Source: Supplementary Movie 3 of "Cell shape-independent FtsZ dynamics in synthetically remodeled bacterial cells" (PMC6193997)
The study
The authors reshape living Escherichia coli cells by growing them in micron-sized holes moulded in agarose, and study the cell division protein FtsZ at midcell. The cells are treated with A22, which disrupts MreB and so the rod shape, and cephalexin, which blocks division by inhibiting FtsI.

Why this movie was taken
It concerns ZipA, a protein that anchors FtsZ to the membrane, in one drug-treated cell with an enlarged diameter (2.26 µm; an untreated cell is about 1 µm wide). The cell stands upright in its hole, so the view is along its long axis, at the division plane. There is one panel and one grey-scale channel: ZipA-GFP, with brighter meaning more fluorescence. Scale bar 1 µm. No clock is printed. The methods give 2 s intervals for time-lapse series used for kymographs, but do not say whether this applies to this 29-frame file. Imaging was at room temperature (about 23–24 °C).

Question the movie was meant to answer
How is the ZipA-GFP signal distributed at the division plane of an enlarged cell, and does that distribution change over time, and if so how?

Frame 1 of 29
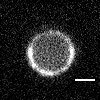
ZipA is an inner-membrane protein with a single transmembrane helix and a flexible cytoplasmic arm that binds the C-terminal tail of FtsZ, so ZipA-GFP at midcell largely reports where FtsZ filaments are tethered to the membrane. In other work, FtsZ filaments treadmill around the division site, adding GTP-bound subunits at one end and losing them at the other, and they help guide septal wall synthesis. Here cephalexin blocks FtsI, so the septum should not close, while A22 has removed MreB's control of width and let the cell widen to more than twice normal. The test is whether the anchor stays fixed on this longer circumference or redistributes with time, as it might if it follows treadmilling filaments.

At the start, ZipA lines the whole circumference but unevenly: it is dense in patches along two opposite flanks and the arc that joins them, and sparse on the remaining arc. That suggests several filament clusters rather than one uniform ring, although a slight tilt of the cell could also dim one side. The weak interior signal is probably out-of-focus ZipA in membrane above and below the plane, since ZipA is not a soluble protein. One frame cannot show whether the patches move.

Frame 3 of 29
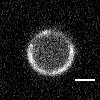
ZipA is redistributing along the membrane within two frame steps, so the anchor does not seem locked to fixed sites. On the formerly sparse arc, a distinct patch now stands out where there was only faint, diffuse signal. On the arc joining the two dense flanks, the heaviest ZipA has shifted toward one flank, while the opposite flank has lost its compact peak and its signal extends further along the rim toward that arc. The other flank's patch stays nearly in place, and the cell outline does not move, which argues against the whole cell turning or drifting.

Local gain and loss would fit ZipA binding wherever FtsZ filaments grow and being released to diffuse where they shrink. Some shifts share one circumferential direction, as treadmilling could produce, but three noisy frames cannot separate travelling patches from ones that dissolve and reform elsewhere. The general dimming is probably partly GFP bleaching, so the new patch is stronger evidence than the losses.

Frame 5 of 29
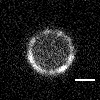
ZipA sharpens into separate clusters, mostly by local gain and loss rather than by patches sliding toward each other. On the flank that was brightest near its middle, ZipA is lost over two frames from the end facing the sparse arc, while the end nearer the heavy arc keeps its signal. The brightest point therefore moves about 0.3 µm without any visible advance of the leading edge. The densest ZipA on the heavy arc meanwhile condenses in place, brightening at its centre and thinning toward the middle of that arc.

On the opposite flank, the far end loses ZipA as a small separate patch builds further toward the sparse arc; the stretch behind it stays dense and almost still. Clusters that hold their position while others change argue against rotation of the cell. On the sparse arc, one patch fades in place while another brightens beside it.

FtsZ filaments shrinking at one end and growing or bundling elsewhere would produce this, with ZipA probably binding and releasing as they do. One-sided loss is what the rear of a treadmilling filament should show, but two frames without matching growth at a front cannot establish travel.

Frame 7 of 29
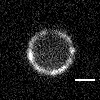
ZipA keeps redistributing along the membrane, with two clusters shifting in the same circumferential sense and others exchanging in place. The heavy patch on the lower arc extends toward the middle of that arc: a second peak appears beside it, then becomes at least as bright while the original site fades. This fits FtsZ filaments growing at one end and shrinking at the other, with ZipA following, although one cluster forming as its neighbour dissolves would look similar.

On the opposite flank, the compact cluster sharpens and creeps about 0.1 µm toward the sparse arc, a little in each frame, so it moves slowly rather than holding still. The small patch that had separated from it blurs into a continuous faint band.

On the flank adjoining the heavy patch, the ZipA cluster fades where it stood while a new one brightens about 0.4 µm away, nearer the sparse arc. A signal that disappears at one site and appears at another, with no intermediate position, suggests local turnover of FtsZ filaments rather than travel. The anchor thus combines slow-moving and rapidly exchanged clusters, with no sign of the ring closing.

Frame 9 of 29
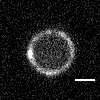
The lower arc's ZipA continues to advance in one direction, which strengthens the case for a travelling cluster. Its peak holds almost still for one frame, then shifts about 0.2 µm toward the flank with the compact cluster, while signal keeps falling at the site it occupied earlier. FtsZ filaments growing at the front and shrinking behind would carry the anchor this way, though successive local assembly is not excluded.

The compact cluster gains signal and creeps another 0.1 µm toward the sparse arc, so it has now moved steadily for about four frames, by roughly 0.2 µm in all. It goes the same way round the circumference as the lower cluster but more slowly. Different rates fit separate groups of FtsZ filaments better than rotation of the whole cell.

On the other flank, ZipA disperses in place: the patch fades over both steps without sliding along the rim, which favours local turnover. Meanwhile a patch on the nearby sparse arc strengthens and stays for two frames, probably by recruiting ZipA to newly formed or bundled FtsZ filaments. Gains alongside losses argue that bleaching alone cannot explain the pattern.

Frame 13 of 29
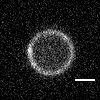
ZipA is now leaving its most persistent cluster, without yet abandoning the site. The compact cluster stays strong and nearly still for two frames, then loses signal over the next two, mostly from the side facing the lower arc. Its remaining peak ends about 0.15 µm nearer the sparse arc, the same sense in which it crept before. FtsZ filaments shrinking at the rear could produce this, though uneven loss of a bundle would too. The rest of the ring dims far less, so bleaching alone is unlikely.

The lower arc's cluster brightens for one frame, then stalls and disperses, so its advance was not as sustained as I suggested. The ZipA patch where the sparse arc meets the opposite flank flattens and then sharpens again close to the same place; any shift is no larger than the uncertainty in its position. On the sparse arc near the compact cluster, another patch holds one position for about three frames and fades, while a modest one appears between the compact cluster and lower arc.

Some of the released ZipA probably diffuses and rebinds FtsZ elsewhere, leaving the ring more even but no narrower.

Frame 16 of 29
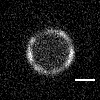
ZipA has built a second strong cluster on the flank opposite the compact one. A faint spot near the lower arc brightens, and within two frames the dense stretch extends up the flank to roughly 0.7–0.8 µm. FtsZ filaments probably grew or bundled there and recruited ZipA diffusing in the membrane; bleaching cannot produce such a gain.

The compact cluster holds for one frame, then its peak moves about 0.2–0.3 µm toward the lower arc, reversing its earlier shift. The ZipA patch near the other end of the sparse arc brightens and its peak moves about 0.2 µm away from the new cluster, while the brightest point of the new cluster shifts up its flank. All three shifts share one circumferential sense. A small turn of the cell, which its round outline would not reveal, could therefore contribute, although it cannot create the new cluster; turnover within bundles could also move the peaks.

On the sparse arc, one patch fades as another forms beside the compact cluster, leaving a gap. The more even ring was therefore temporary, and its diameter is unchanged.

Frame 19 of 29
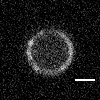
ZipA is leaving both flank clusters, so the newer one is as temporary as the first. The newer cluster first contracts to one intense peak, its end toward the lower arc fading, then dims and spreads into a broad band. Where that end tapers into the lower arc, a spot appears and lasts two frames. FtsZ filaments probably assembled or bundled there as the flank bundle came apart; the spot did not visibly travel from the peak, so relocation by local turnover is likelier than treadmilling of one cluster.

The compact cluster holds for about two frames, then weakens abruptly. The ZipA patch beside it brightens as this happens and becomes the stronger of the two, shifting by no more than about 0.1 µm. That looks like an exchange of occupancy between neighbouring FtsZ bundles rather than one cluster moving. Another patch fades nearly in place at the far end of the sparse arc, while a faint one appears in the gap.

Bleaching probably adds to the overall dimming but cannot explain the new spots. The circumference shows no constriction.

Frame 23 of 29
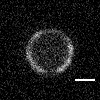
ZipA reassembles a strong cluster on the newer flank, so its dispersal there was not final. The broad band first loses its end toward the sparse arc, then condenses over two frames into one compact, intense peak, which weakens one frame later. FtsZ filaments probably bundled there and captured ZipA diffusing in the membrane; bleaching cannot brighten it.

As it condenses, the peak shifts about 0.2 µm up the flank toward the sparse arc. The spot below that flank proves longer-lived than I could say before: it persists throughout and creeps about 0.15 µm the other way, toward the middle of the lower arc. Two clusters separating in this way fit FtsZ filaments of opposite polarity and rule out whole-cell rotation as the cause. On the opposite side of the lower arc, another spot holds its place for two frames and then flattens into a diffuse band, as ZipA thins in the middle of that arc.

The compact cluster and its neighbour merge into one band, then disperse, as ZipA builds up in the former gap beside them. The ring's diameter remains unchanged.

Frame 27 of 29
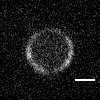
ZipA shifts back to the two flanks, so the cluster in the former gap was also temporary. That patch fades within two frames as ZipA rebuilds on the neighbouring flank, near the old compact cluster's site. The rebuilt cluster is at first heaviest toward the lower arc, broadens into a nearly even band for one frame, then peaks about 0.3 µm nearer the sparse arc. The simplest reading is loss of FtsZ filaments at one site and renewed bundling at others, with ZipA exchanging through the membrane; the even intermediate band makes a single travelling cluster less likely.

The opposite flank's upper end also extends about 0.2 µm toward the sparse arc, in the last frame and with lower signal. The two flanks thus change in opposite circumferential senses, which argues against whole-cell rotation.

The long-lived spot below that flank fades, while a secondary peak about 0.5 µm away, already present, becomes dominant without much movement. That is a change in local occupancy, not travel. The sparse arc empties and then faintly refills, partly perhaps through focus. The ring still does not narrow, as expected with FtsI blocked.

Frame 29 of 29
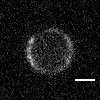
ZipA becomes concentrated on one flank because that flank holds its signal while the other loses about a quarter, so the ring is still remodelling when the movie ends. On the stable flank, a patch builds near the sparse arc within one frame and brightens in place, while the main peak toward the lower arc weakens and broadens, so the flank's total hardly changes. The opposite flank's lower peak fades where it stands, along with the rest of that side. FtsZ bundles probably formed at the new patch and came apart on the other flank; bleaching may deepen the losses but cannot explain the gain.

Across the movie, ZipA stays on the circumference as unequal, changing clusters. The clearest sustained motion is early, when the compact cluster creeps about 0.4 µm along the rim and the lower-arc cluster advances in the same sense. Later changes are mostly clusters forming and dissolving in place, with short shifts either way. This fits an anchor following dynamic FtsZ, but ZipA alone cannot prove treadmilling. The ring stays about 2.1 µm across, measured between its bright crests, so these dynamics continue without visible constriction.

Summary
ZipA spans the inner membrane and binds the FtsZ tail, so ZipA-GFP at midcell largely reports where FtsZ filaments are tethered. In other work those filaments treadmill, and ZipA may act as a passive attachment for them (PMC6016244). Here ZipA lines the whole division circumference as unequal clusters that keep remodelling. It begins dense on both flanks and the lower arc (frame 1). The lower arc's cluster shifts about 0.7 µm along the rim through frames 5–9, and the first flank's compact cluster creeps about 0.4 µm in the same sense through frames 5–14. By frame 13 the ring is more even, as that cluster weakens. The opposite flank then builds a cluster (frames 14–16), loses it (17–19) and rebuilds it (20–22), before ZipA ends concentrated on the first flank (frame 29). FtsZ filaments probably grew or bundled where ZipA gathered and came apart where it thinned. Ring signal falls by about half, smoothly, probably mainly by bleaching: FtsZ rings in another movie of this study fade as much or more over a similar number of frames. The ring stays about 2.1 µm across between its crests, consistent with FtsI blocked by cephalexin. At 2 s per frame, which is unconfirmed, the movie spans about 56 s; an FtsZ movie of the same study prints about 7 s per frame, which would make it over 3 min.

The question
ZipA is distributed around the division plane as a continuous but patchy ring, and the pattern changes throughout. The movie answers this part clearly: frames 1, 7, 13, 22 and 29 each show different dense sites on a circumference of unchanged size, and local gains (frames 14–16 and 20–22) cannot be bleaching. How the pattern changes is answered only partly. In the first half, clusters move along the rim with a modest net bias in one circumferential sense, at different rates. In the second half there is no net direction: a few clusters shift briefly either way (frames 20–22), while most form, fade or exchange with neighbours in place (17–19, 24–29). That fits ZipA following treadmilling FtsZ, but FtsZ itself was not imaged, broad peaks are noisy and the interval is uncertain.

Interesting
First, the frame interval decides whether the motion matches treadmilling. FtsZ treadmills at about 30 nm/s in E. coli (PMC9525312). The compact cluster's creep averages about 45 nm per frame, so about 23 nm/s at 2 s per frame or 6–7 nm/s at 7 s. The lower-arc shift averages about 180 nm per frame, so about 90 or 26 nm/s, and it may be partly local exchange. Neither interval fits both (moderate confidence). Two-colour imaging of FtsZ and ZipA with a known interval, plus a GTPase-deficient FtsZ mutant, would test it.

Second, one flank holds a strong cluster through frames 1–18, though weaker from frame 13, and regains one late (24–29), while the sparse arc seldom matches it. The membrane or residual division proteins might favour that site, but tilt could also brighten it (low confidence). Longer movies of many cells, with focal stacks, would separate these.

Third, ZipA lost from clusters does not visibly accumulate inside the ring, where signal falls at least as fast as on the rim, so it may spread through the membrane or simply bleach (low confidence). Bleaching a cluster and tracking single ZipA molecules would measure exchange and diffusion.

